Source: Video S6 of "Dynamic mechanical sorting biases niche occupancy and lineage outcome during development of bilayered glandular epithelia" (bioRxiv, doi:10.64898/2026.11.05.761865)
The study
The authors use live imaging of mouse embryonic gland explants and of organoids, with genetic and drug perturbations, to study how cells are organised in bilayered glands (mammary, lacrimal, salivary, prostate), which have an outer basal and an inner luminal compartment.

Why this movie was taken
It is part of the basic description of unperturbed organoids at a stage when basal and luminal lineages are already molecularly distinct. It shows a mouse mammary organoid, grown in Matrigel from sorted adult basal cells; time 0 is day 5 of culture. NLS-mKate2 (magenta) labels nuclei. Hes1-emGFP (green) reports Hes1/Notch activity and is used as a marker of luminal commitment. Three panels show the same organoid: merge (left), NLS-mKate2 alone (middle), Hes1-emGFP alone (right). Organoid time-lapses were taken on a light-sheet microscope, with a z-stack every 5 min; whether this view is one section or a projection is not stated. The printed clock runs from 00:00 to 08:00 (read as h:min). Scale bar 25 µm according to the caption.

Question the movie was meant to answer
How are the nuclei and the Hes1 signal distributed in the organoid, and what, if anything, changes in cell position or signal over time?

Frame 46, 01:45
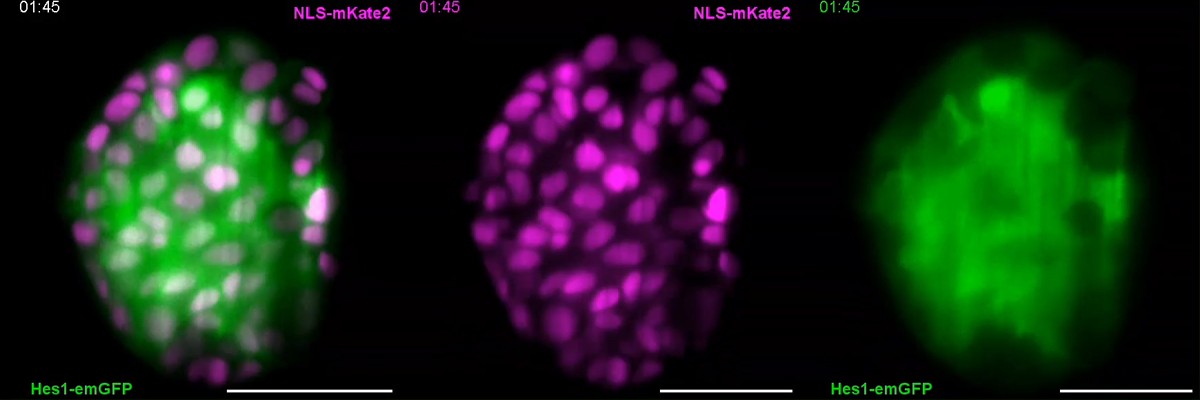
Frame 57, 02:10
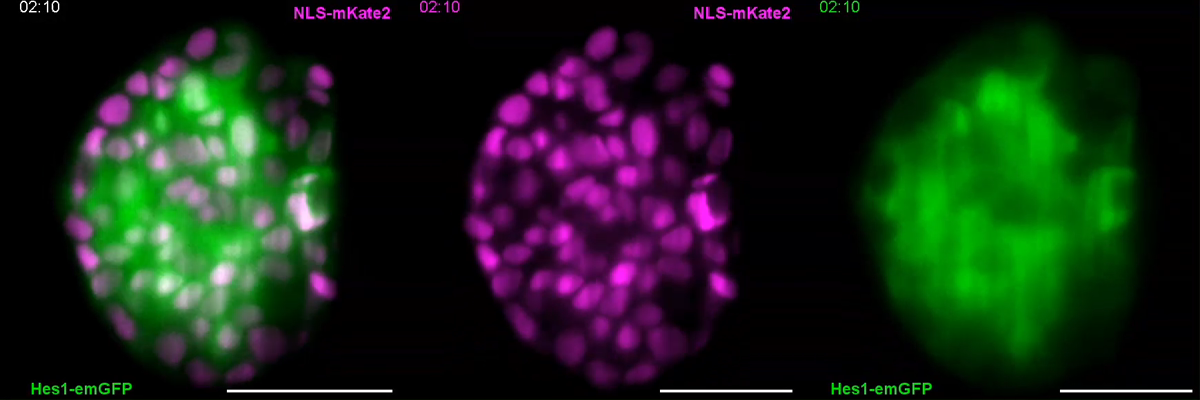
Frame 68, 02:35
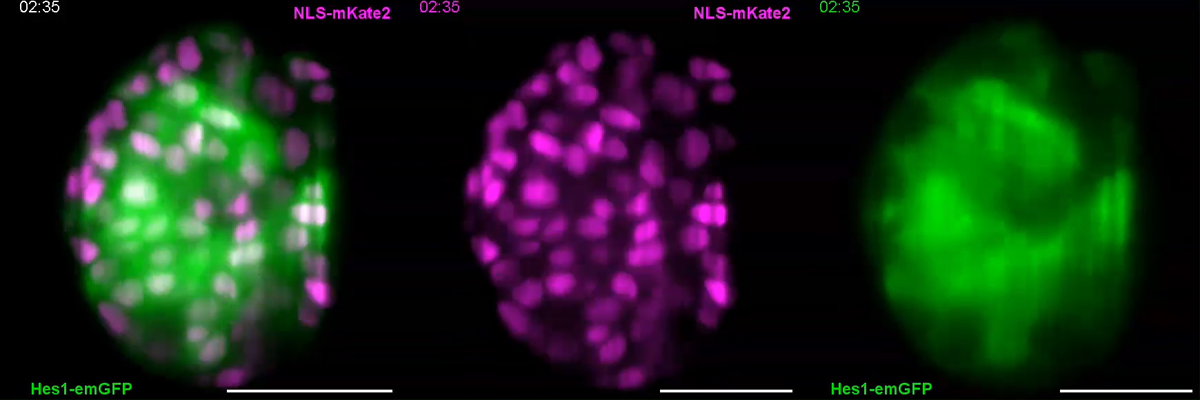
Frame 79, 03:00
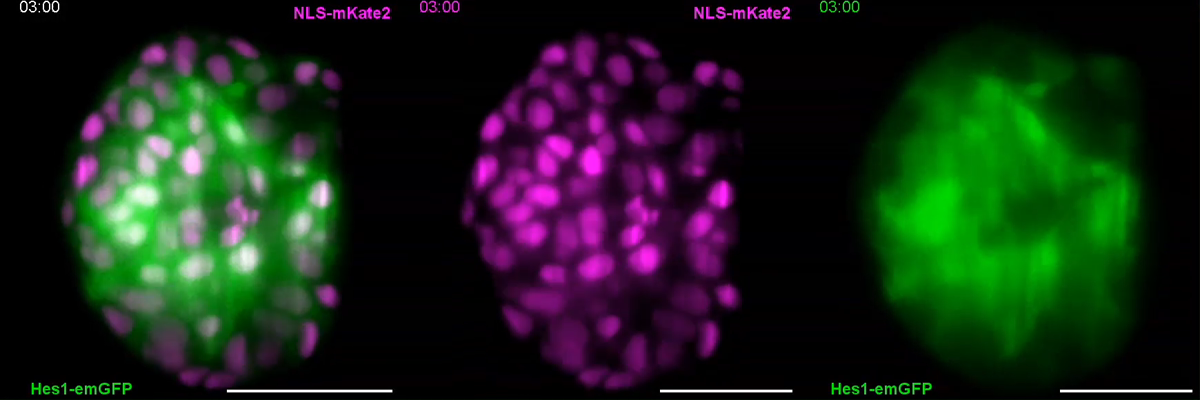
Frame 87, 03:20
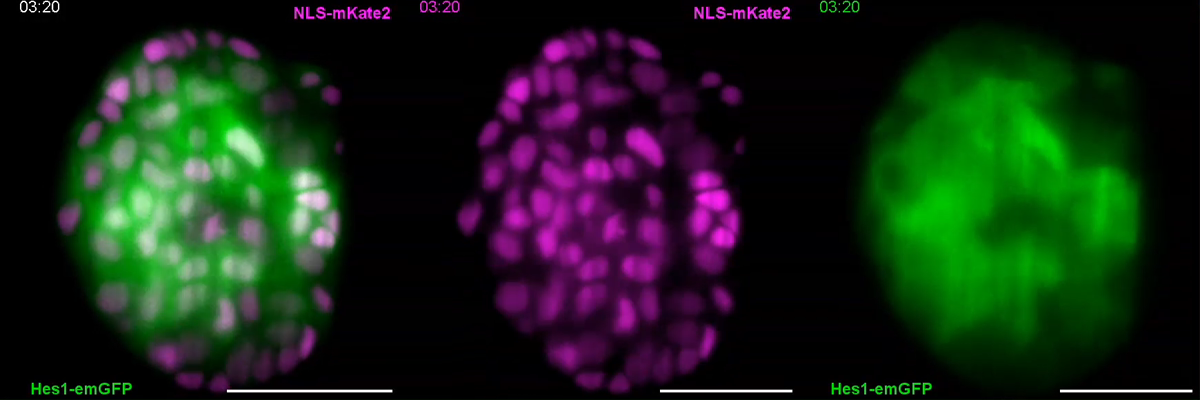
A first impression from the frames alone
Two Hes1-high cells reach or approach the margin in turn, keep reporter for tens of minutes, and are later covered by Hes1-low cells. Seen: a nucleus in the Hes1-high domain moves outward from about 01:20. A Hes1-emGFP strip reaches the edge beside it from about 02:25, and a Hes1-low nucleus lies outside it by about 04:15. A second cell repeats this, with a Hes1-emGFP rim at the edge at about 04:40 to 05:10 and a large Hes1-low nucleus over it by 05:20 to 05:35. Known: basal cells normally occupy the matrix-facing position and Notch/Hes1 activity marks luminal commitment. Inference: fate does not prevent access to the basal position. Order may be restored by basal-like cells spreading over the gap, because they hold matrix better, rather than by the luminal cell being expelled. The repeat at nearly the same place suggests a locally weak site in the outer row.

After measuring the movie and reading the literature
Inner cells briefly approach the organoid's outer layer
In one mouse mammary organoid, two inner-type (Hes1-high) cells in turn come close to the same stretch of outer edge and at least the first goes back inside; they are the very cells that the authors mark with arrows as "In-Out-In" in another video.

What cannot be settled comes first: this is one optical section without membrane or laminin label, so matrix contact is shown in 0 of 2 cells, and spreading of a covering cell in 0 of 2 events.

In this day-5 mammary organoid, Hes1-low cells form an outer row around a Hes1-high interior. The file holds 97 distinct images at 5-min spacing. Two Hes1-high cells in turn approach the lower-left margin. Of four bright edge patches, the two longest are at 210-215 deg (135-185 min) and 205-220 deg (275-325 min), peaking at 0.67 and 0.69 of interior level against a typical 0.30. Tracks guided by the authors' arrows take nucleus A from 49 px deep to 18 px and back to 46 px, and B from 45 to 22 px and then 28-36 px, after which its identity is ambiguous. At 7 ranked time points their green lies at the 89th-97th percentile for their depth.

Several measurements weaken the reading. A jumps 21 px at 115-125 min, so a swap is possible. Its green falls from 1.04 to 0.59 at the edge, as it does for all shallow nuclei. B's edge patch peaks when its nucleus is 32-36 px deep. Neither nucleus passes my estimate of the authors' 5-um line, although the contour includes halo and the scale bars disagree.

The finding is already in the source. Video S8 is a crop of this organoid, registering at r = 0.94-0.98 at 5 of 5 times, and its In-Out-In arrows follow these two cells. Fig. 1I appears to print the first. The text reports exchange in about 40% of Hes1-high tracks in 6 h, mean stays of about 40 min and stable reporter states (Fig. 1). One independent movie was testable, salivary Video S7, and it shows an arrowed excursion; S10 lacks Hes1.

The interpretation is partly supported. That committed cells visit the basal zone is the authors' own conclusion. Better matrix holding by basal cells is their mechanism, tested there by knockouts and contact angles and untested by this movie. Covering instead of inward movement fails for A, which moves inward against a stable contour, and is not excluded for B, where the covering nucleus appears in place beside and below it. A weak site does not follow from 2 of 4 patches when exchanges are common. What is left unreported is speculation about a reused site or gap closure.

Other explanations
Covering by spreading Hes1-low cells with no inward movement: about 0.1. For: Hes1-low nuclei later flank the site. Against: A's depth rises from 18 to 46 px with a nearly constant contour, 1 of 2 cells; the event-2 nucleus appears in place. For B this rival is less well excluded, and both processes can act together.
Movement through the section, track swap, or covering nuclei always outside at another depth: about 0.25. For: event-2 nucleus enters from out of plane, A's 21-px jump, a single plane. Against: no focus jump, authors' arrows follow the same cells. The z-stack test cannot be run.
Local weak site: about 0.07. For: 2 of 4 edge patches at 205-220 deg. Against: the other 2 of 4 elsewhere, and exchange in about 40% of Hes1-high tracks in 6 h. No chance model was run.
Reporter loss at the edge: minor. A's dip is in the direction of the shared depth trend and A stays at the 92nd-97th percentile at the 4 ranked points.

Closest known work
Only one paper was opened: the source preprint (10.64898/2026.11.05.761865). Same organoid, same cells, same conclusion of transient exchange. Left over: the speculation that covering cells or a reused site contribute.
Not opened, search openings only: PMC12084385 (Notch1 activation switches basal cells to luminal fate; conversion, not short visits). PMC7217937 (vertical cell movements in salivary and tooth placodes; no basal-luminal exchange). PMC12746711 (polarity of migrating luminal cells in mammary organotypic culture; no exchange in the opening).
Ten searches gave nothing closer. Prior papers I recalled on mammary self-organisation and salivary cells returning to the surface were not retrieved, so absence from the wider literature is not established.

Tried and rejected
Looked first at 180 deg, where a bright strip lies under a small nucleus at about 02:35-03:00; the angular map put the strongest edge signals lower, at 205-220 deg. An automatic search for the covering nucleus failed, locking onto an inner nucleus, so a check was read by eye. Splice, focus jump, contour shift and large rotation were tested and rejected. Calibration in micrometres was abandoned because the bars disagree. Not run: blind tracking, 3D tracking, a chance model for the repeated site, tracking of the event-1 covering nucleus.

